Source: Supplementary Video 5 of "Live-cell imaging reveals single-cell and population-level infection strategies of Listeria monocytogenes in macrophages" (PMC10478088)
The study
The authors infect mouse macrophages with fluorescent Listeria monocytogenes and follow individual bacteria by time-lapse confocal microscopy to see what becomes of each one.

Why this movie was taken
It is a live version of an internalisation assay. RAW 264.7 mouse macrophages (brightfield, grey) were infected for 45 min with wild-type bacteria carrying constitutive GFP (green), then washed. Just before imaging, the living, unpermeabilised cells were briefly stained with an anti-Listeria antibody and a Brilliant Violet 421 secondary (shown magenta), meant to mark bacteria outside the host cells at that moment. The label is applied once, so it reports position at the start only. Green and magenta together can look white. Gentamicin, which acts on extracellular bacteria, is in the medium. The matching figure used 0.25 bacteria per macrophage; the movie caption does not state the ratio. Single panel; printed clock from 0.0 to 4.8 h after gentamicin, 60 frames, so roughly 5 min apart (estimated). Scale bar 10 µm.

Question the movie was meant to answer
What happens over time to bacteria with and without the antibody label at the start?

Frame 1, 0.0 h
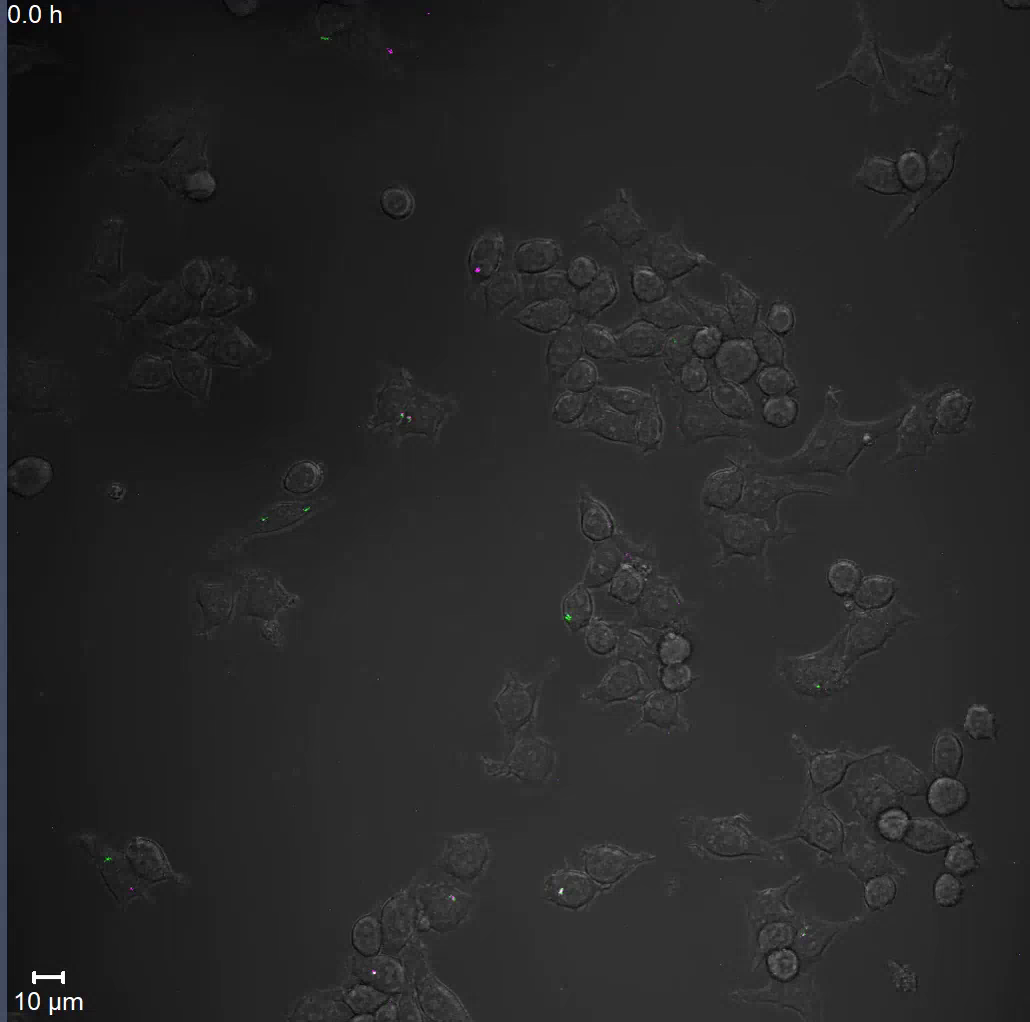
Listeria monocytogenes lives inside host cells, and RAW 264.7 macrophages are built to eat and kill it. A macrophage engulfs the bacterium into a phagosome, which normally acidifies and fuses with lysosomes. From other work, Listeria can escape by perforating that membrane with listeriolysin O, then multiply in the cytosol and use ActA to move on host actin. Antibody cannot cross an intact plasma membrane, so the brief stain should mark only bacteria still exposed at the start. Gentamicin enters cells poorly and should kill mainly those left outside. The movie asks whether initial exposure predicts each bacterium's fate.

At 0.0 h most macrophages carry no visible bacteria, as expected from a low dose, and they look intact, some spread with protrusions and others rounded. GFP without antibody marks probable internalised bacteria: two in one elongated cell, a tight group in a cell at the edge of the lower central cluster, and one or two in a spread lower-left cell that also carries a separate antibody-only spot. Other bacteria carry both signals, including two at the contact of an isolated pair beside the upper cluster and one in a pair beside the bottom cluster, so they were probably bound but not yet sealed inside. A few spots show antibody with little GFP, such as one on a cell bordering the upper cluster; these may be dead bacteria or labelled debris. No replication or escape can be judged yet.

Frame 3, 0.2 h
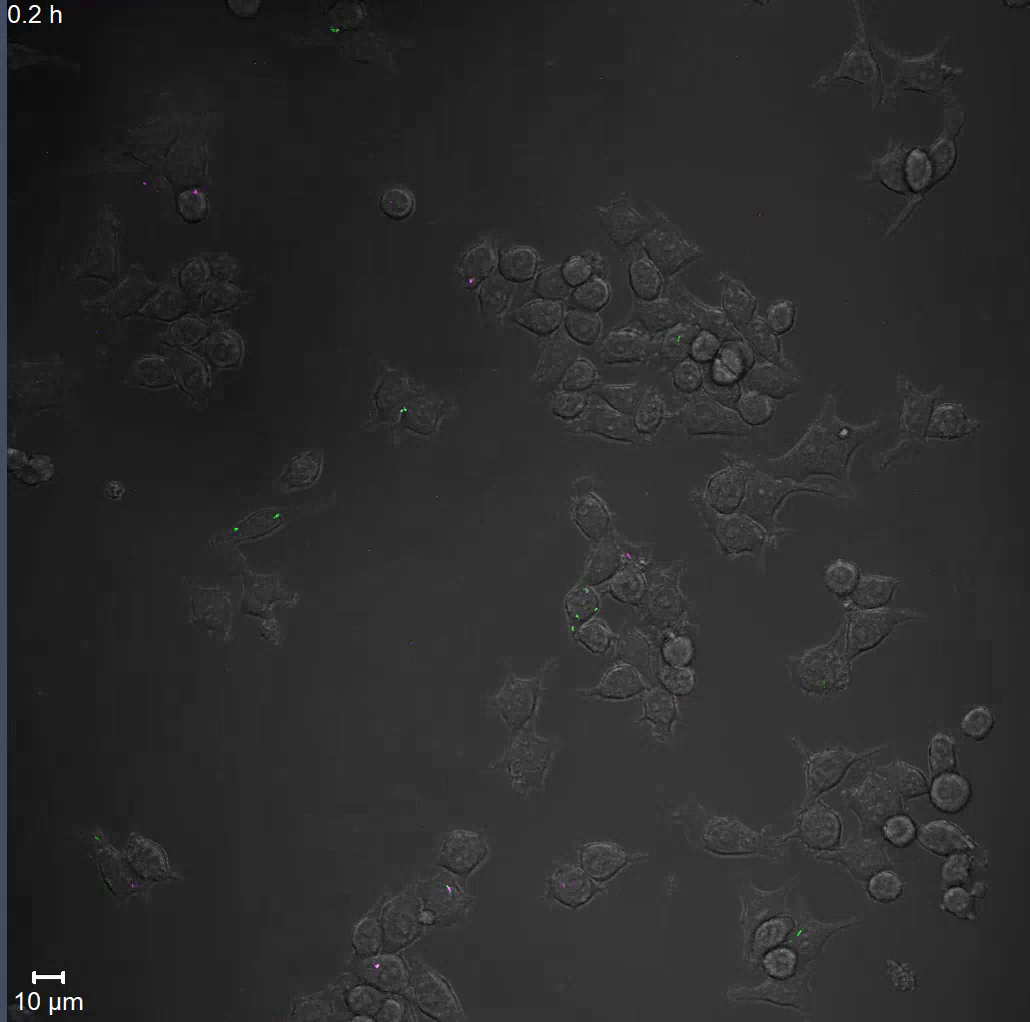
The clearest change is in the infected macrophage at the edge of the lower central cluster, where the tight group of GFP bacteria strings out by 0.1 h and by 0.2 h has scattered to about four points around the cell, roughly 10 µm apart. Ten minutes is too short for growth to explain this, so bacteria already present were moved apart. Motors may be carrying separate phagosomes, or the bacteria may have reached the cytosol and be dispersing; GFP alone cannot tell these apart, and ActA-driven motility would be early here.

In the pair beside the bottom cluster, the doubly labelled bacterium stays bright at 0.1 h but leaves only faint antibody signal at 0.2 h. Killing with loss of GFP would fit, though so would movement out of focus. The two labelled bacteria at the contact of the pair beside the upper cluster keep their GFP.

The macrophages are still proliferating: a large round cell in the upper cluster cleaves into two daughters pressed together, and another at the field edge also splits. Neither shows visible bacteria.

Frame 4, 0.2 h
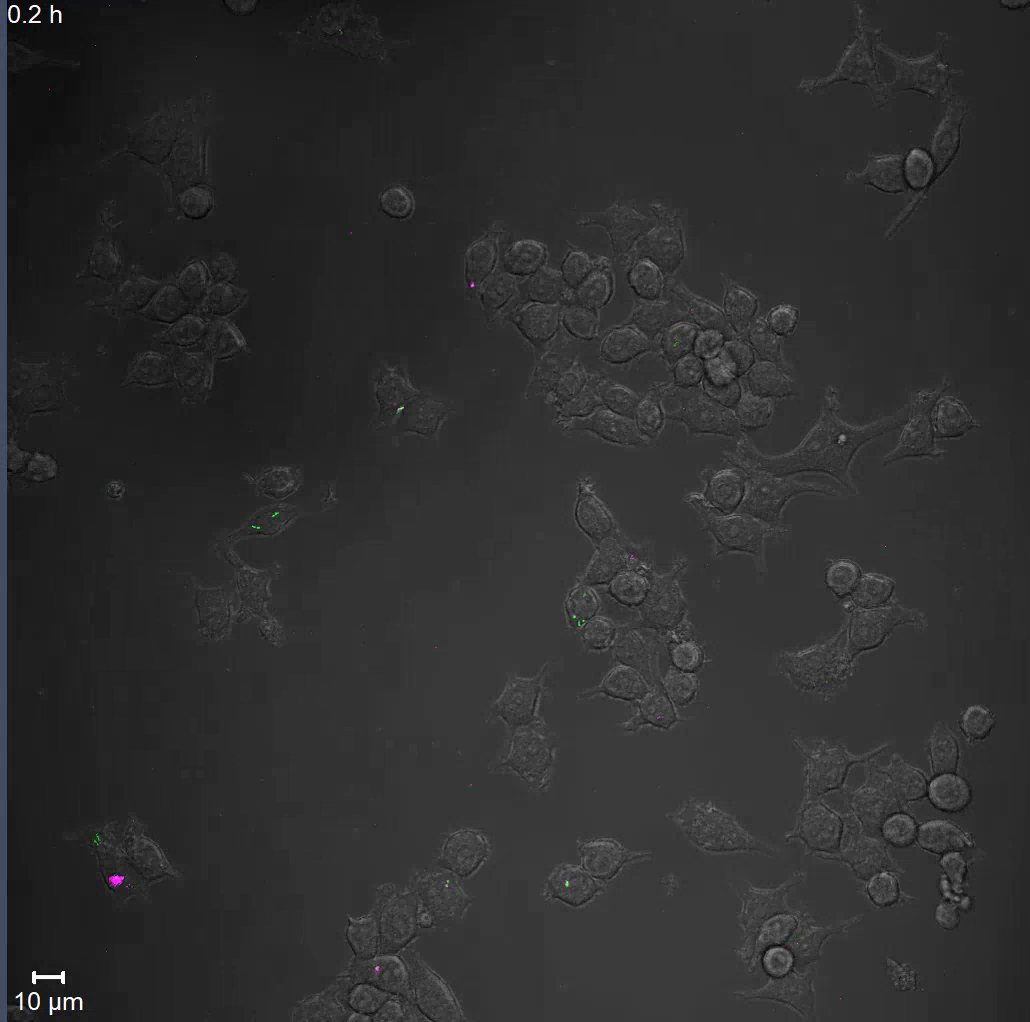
The labelled bacterium in the pair beside the bottom cluster is still alive enough to fluoresce: its GFP is bright again after nearly vanishing, so it had probably moved out of focus. GFP in three other cells fades or disappears over the same few minutes, so a single loss is not evidence of death.

Inside the elongated macrophage, the two bacterial spots draw from roughly 14 to 8 µm apart as the cell body shifts and shortens. The cell's own movement, or transport of phagosomes, could do this. The trailing spot now resolves into two short pieces, but one interval is too brief for a doubling, so it is more likely turned bacteria or an already dividing one. In the lower central cluster, the scattered bacteria partly regroup at the cell's lower edge, showing they are still being moved.

Two rounded macrophages in the lower-right cluster, without visible bacteria, begin to bleb violently. This could be early death or the blebbing that some cells show just after dividing.

An intense antibody mass, about 5 µm across and without obvious GFP, appears on a lower-left macrophage. With no antibody being added, it is probably an aggregate or stained debris that drifted in.

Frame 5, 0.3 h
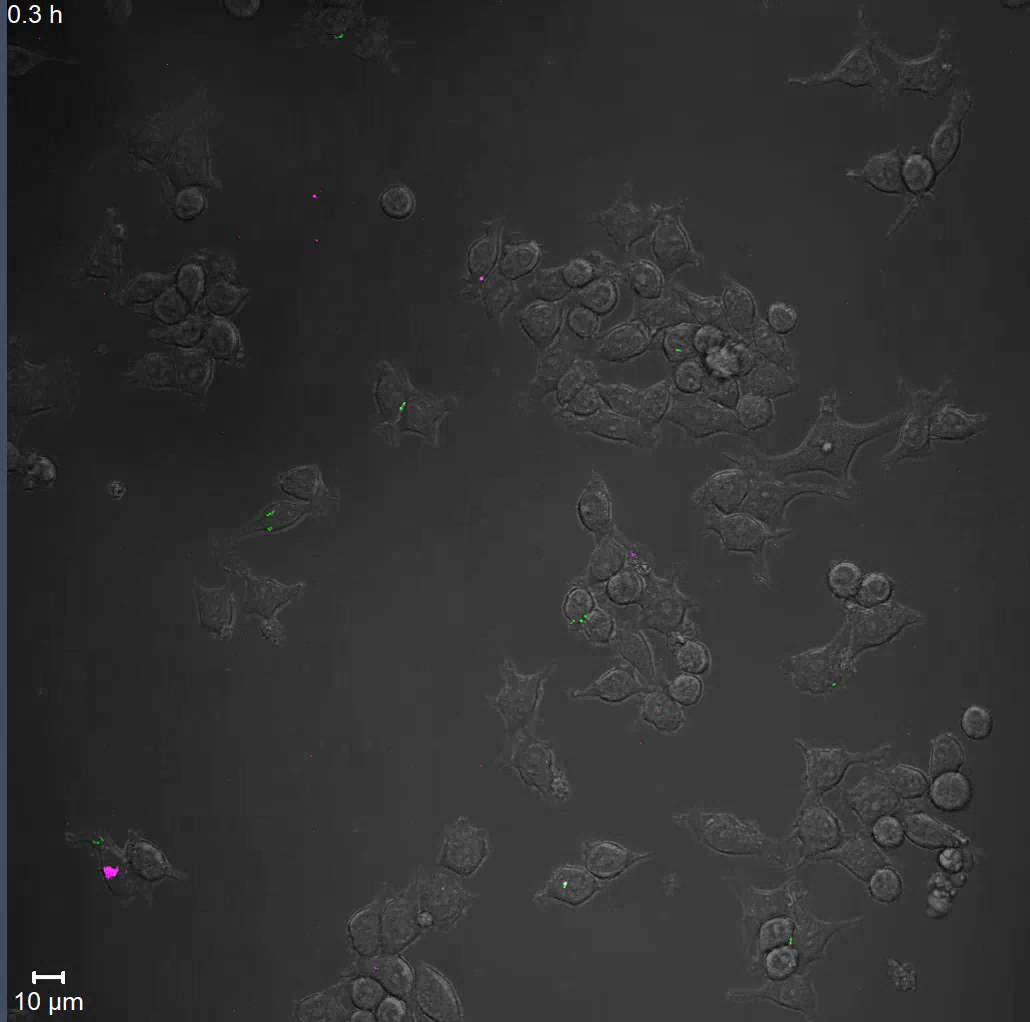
The infected macrophages are migrating and reshaping, carrying their bacteria with them. The elongated cell draws in its long tail, separates from the pair behind and comes up against the neighbour ahead. Its two groups of GFP bacteria turn relative to each other and close from about 8 to 5 µm, which rearrangement of the cell interior could explain without bacterial motility. In the lower-left macrophage, GFP bacteria now sit at the base of a lengthening protrusion. The antibody mass shifts about 3 µm but stays with that cell, so it is probably attached or being taken up rather than drifting past.

In the lower central cluster, the bacteria remain gathered near the contact between two cells; the frames do not show transfer.

GFP appears or strengthens in several other cells, while a few antibody spots fade. Such quick changes probably reflect focus, so neither new infection nor killing can be inferred, and there is still no clear replication.

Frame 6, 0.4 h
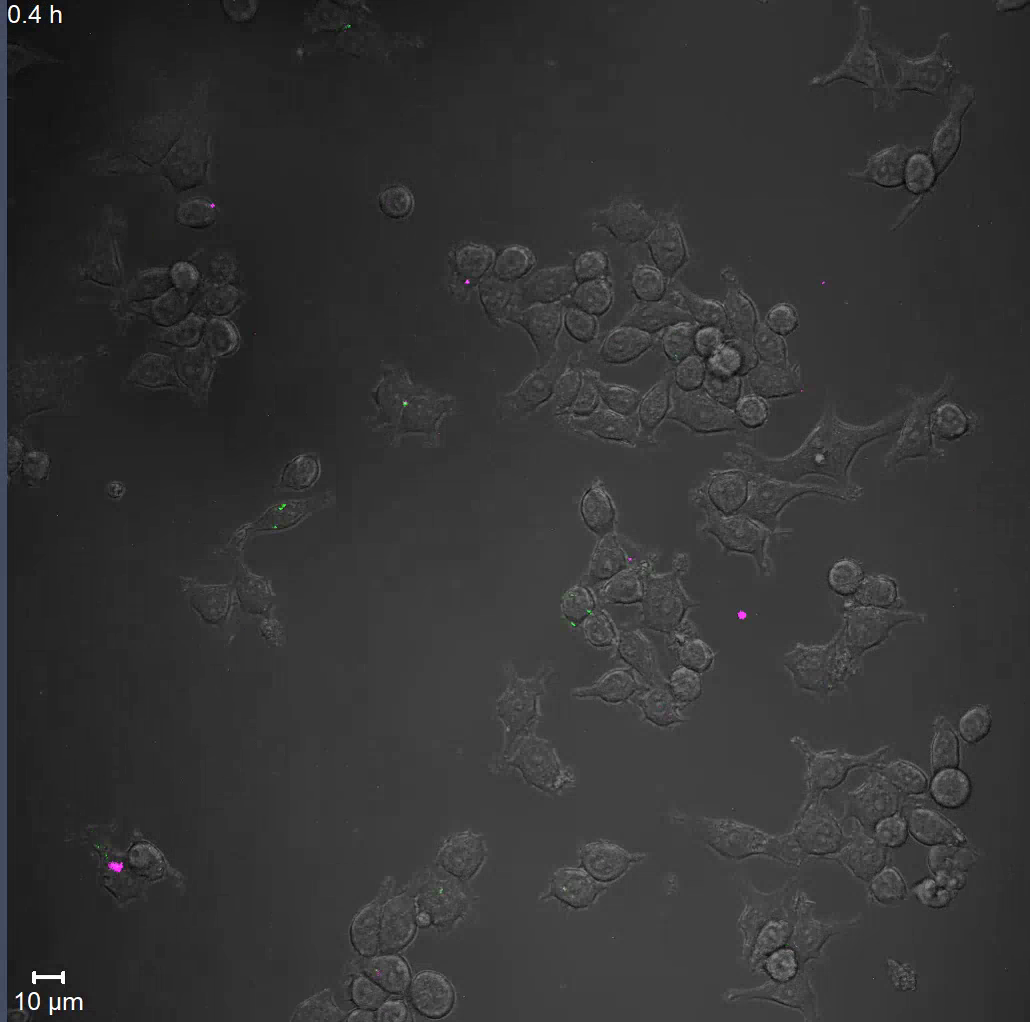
The infected macrophage at the edge of the lower central cluster is still redistributing its bacteria. The group near the cell contact separates into two bright GFP spots about 6 µm apart, with a fainter signal on the far side of the same rounded cell. Repeated gathering and spreading fits moving phagosomes or a reshaping cell as well as ActA motility, so escape remains unproven.

The elongated macrophage's separation was temporary: a thin process again links it to the pair behind, while the neighbour ahead rounds up and parts from it. Its GFP bacteria shift by only a few micrometres.

A new antibody-bright particle without obvious GFP sits in cell-free space, and two earlier free spots are gone. Loose stained material therefore probably moves through the medium, so antibody alone does not identify a bacterium.

The bacterium in the pair beside the bottom cluster dims again, and GFP fades in several other cells. Focus could explain this, so killing cannot be inferred. The labelled bacteria in the pair beside the upper cluster, by contrast, stay bright in both signals at the cell contact. Replication is still not evident.

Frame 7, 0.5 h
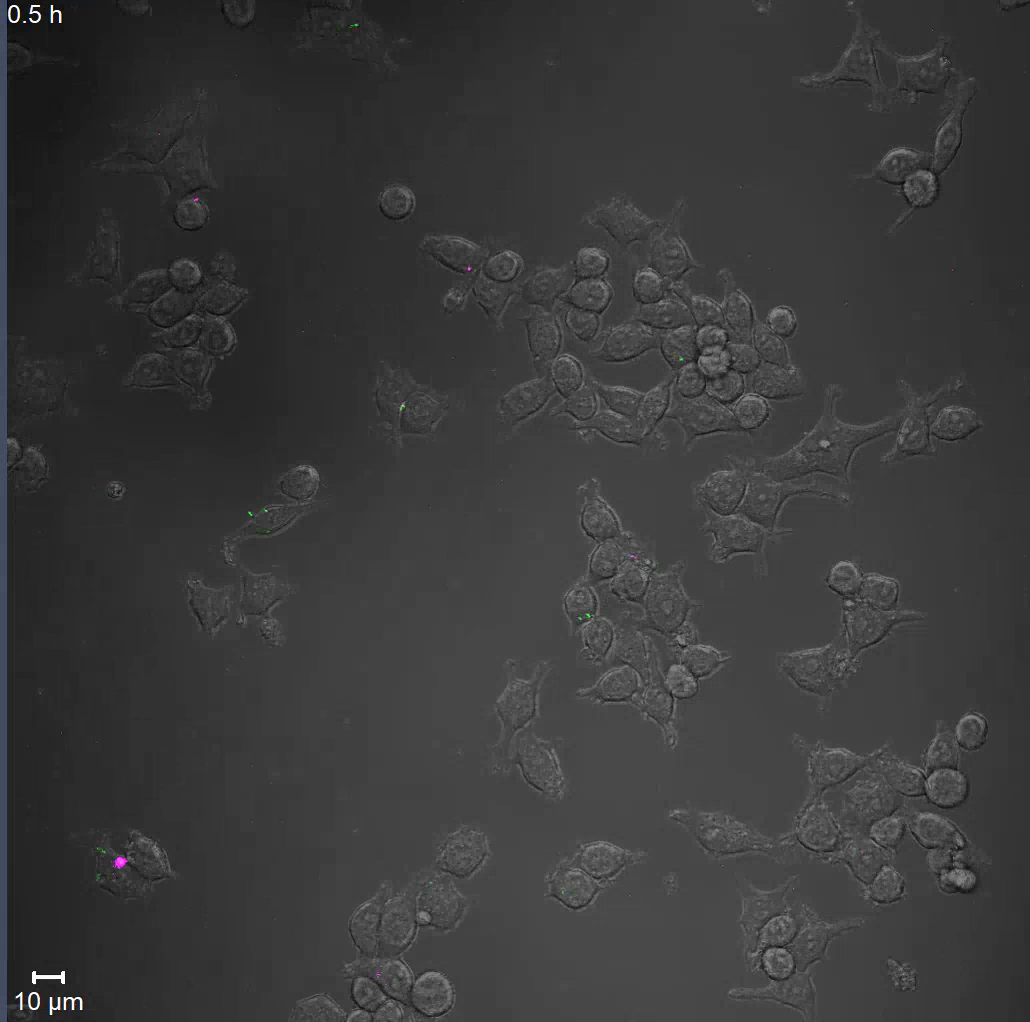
The elongated macrophage is spreading its bacteria out as it moves. The two-part GFP group near the front of the cell gives way to separate spots about 5 µm apart, displaced rearward by several micrometres, while another remains lower in the cell. One spot now lies at or just past the visible cell margin, perhaps in a thin lamella. The cell's thin link to the pair behind has parted. Its bacteria went their separate ways, so whole-cell movement alone explains this less well; vesicle transport, local reshaping or early cytosolic motility remain possible.

In the lower central cluster the opposite happens: GFP spots draw back from about 6 to 2–3 µm apart, beside the neighbouring cell.

In the pair beside the upper cluster, the labelled bacteria still show clear GFP at the contact between the two cells, with antibody mainly at one end. They look like two touching bacteria of which one is better stained; division cannot be inferred. In the pair beside the bottom cluster, only a weak GFP spot remains.

The free antibody particle is gone, whereas the lower-left mass stays with its macrophage, supporting attachment or uptake.

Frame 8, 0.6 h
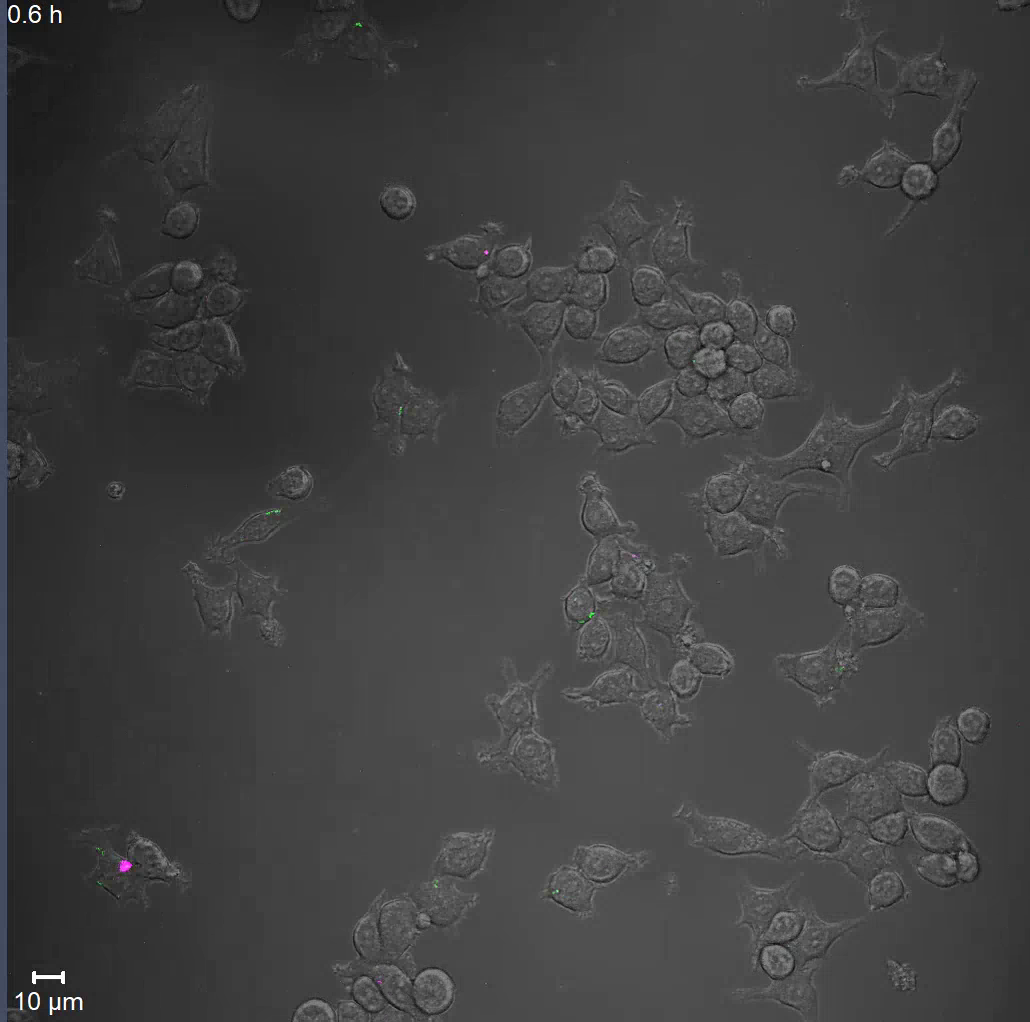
The elongated macrophage now has its bacteria together again: the spots that had spread apart, one of them at or beyond the cell margin, form a short row about 4–5 µm long at its leading end. Its body has pulled away from the rounded neighbour, and its rear is again close to the pair behind. Spreading and then regrouping within minutes fits bacteria being repositioned by a reshaping cell or by vesicle transport. A row could also be a short chain of dividing cells, but one interval cannot show that, and no actin tails are labelled to test motility.

The lower central group stays at the contact between the two cells, with no visible transfer. The antibody-positive spot bordering the upper cluster moves about 7 µm toward the neighbouring cell as its macrophage reshapes, so it probably remains attached or has been taken up.

GFP fades in the upper cluster but appears or strengthens in two lower cells, again probably from focus. Neither replication nor killing is established.

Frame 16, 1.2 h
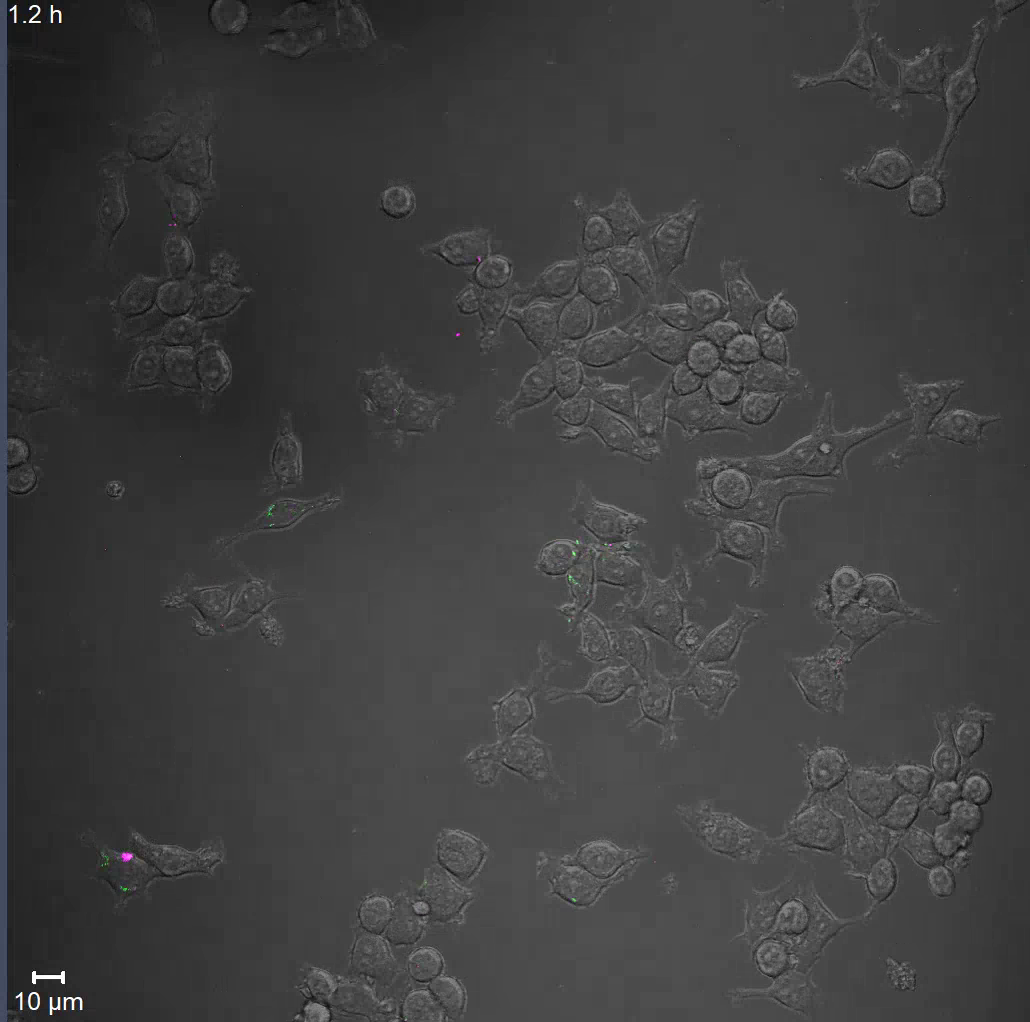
The infected macrophage in the lower central cluster now gives the first sign that its bacteria are multiplying. Its compact GFP group spreads around the rounded cell by 0.7–0.8 h, stays as numerous separate spots, then extends about 25 µm along the contacts between shifting cells by 1.2 h; its total GFP is up by roughly a third to a half, and the lower-left cell's nearly doubles. Cytosolic *Listeria* typically doubles in roughly 40–60 min, so 36 min allows about one division. The elongated macrophage differs: its spots separate, and one reaches the tip of the leading process by 0.9 h, but its total GFP does not rise.

A companion movie with an *actA*-promoter reporter first shows expression 0.5–0.9 h after gentamicin, so cytosolic motility is plausible by now. Neither escape nor cell-to-cell spread is shown here.

The initially labelled bacteria do not gain. The pair beside the bottom cluster keeps one small GFP spot, and the pair beside the upper cluster keeps a spot at its contact that dims at 1.2 h, with little antibody left to see.

The blebbing cells in the lower-right cluster settle into one spread and one small round cell with leftover blebs, so they had not simply died. The antibody mass remains with the lower-left macrophage, while a new antibody-bright particle lies in cell-free space.

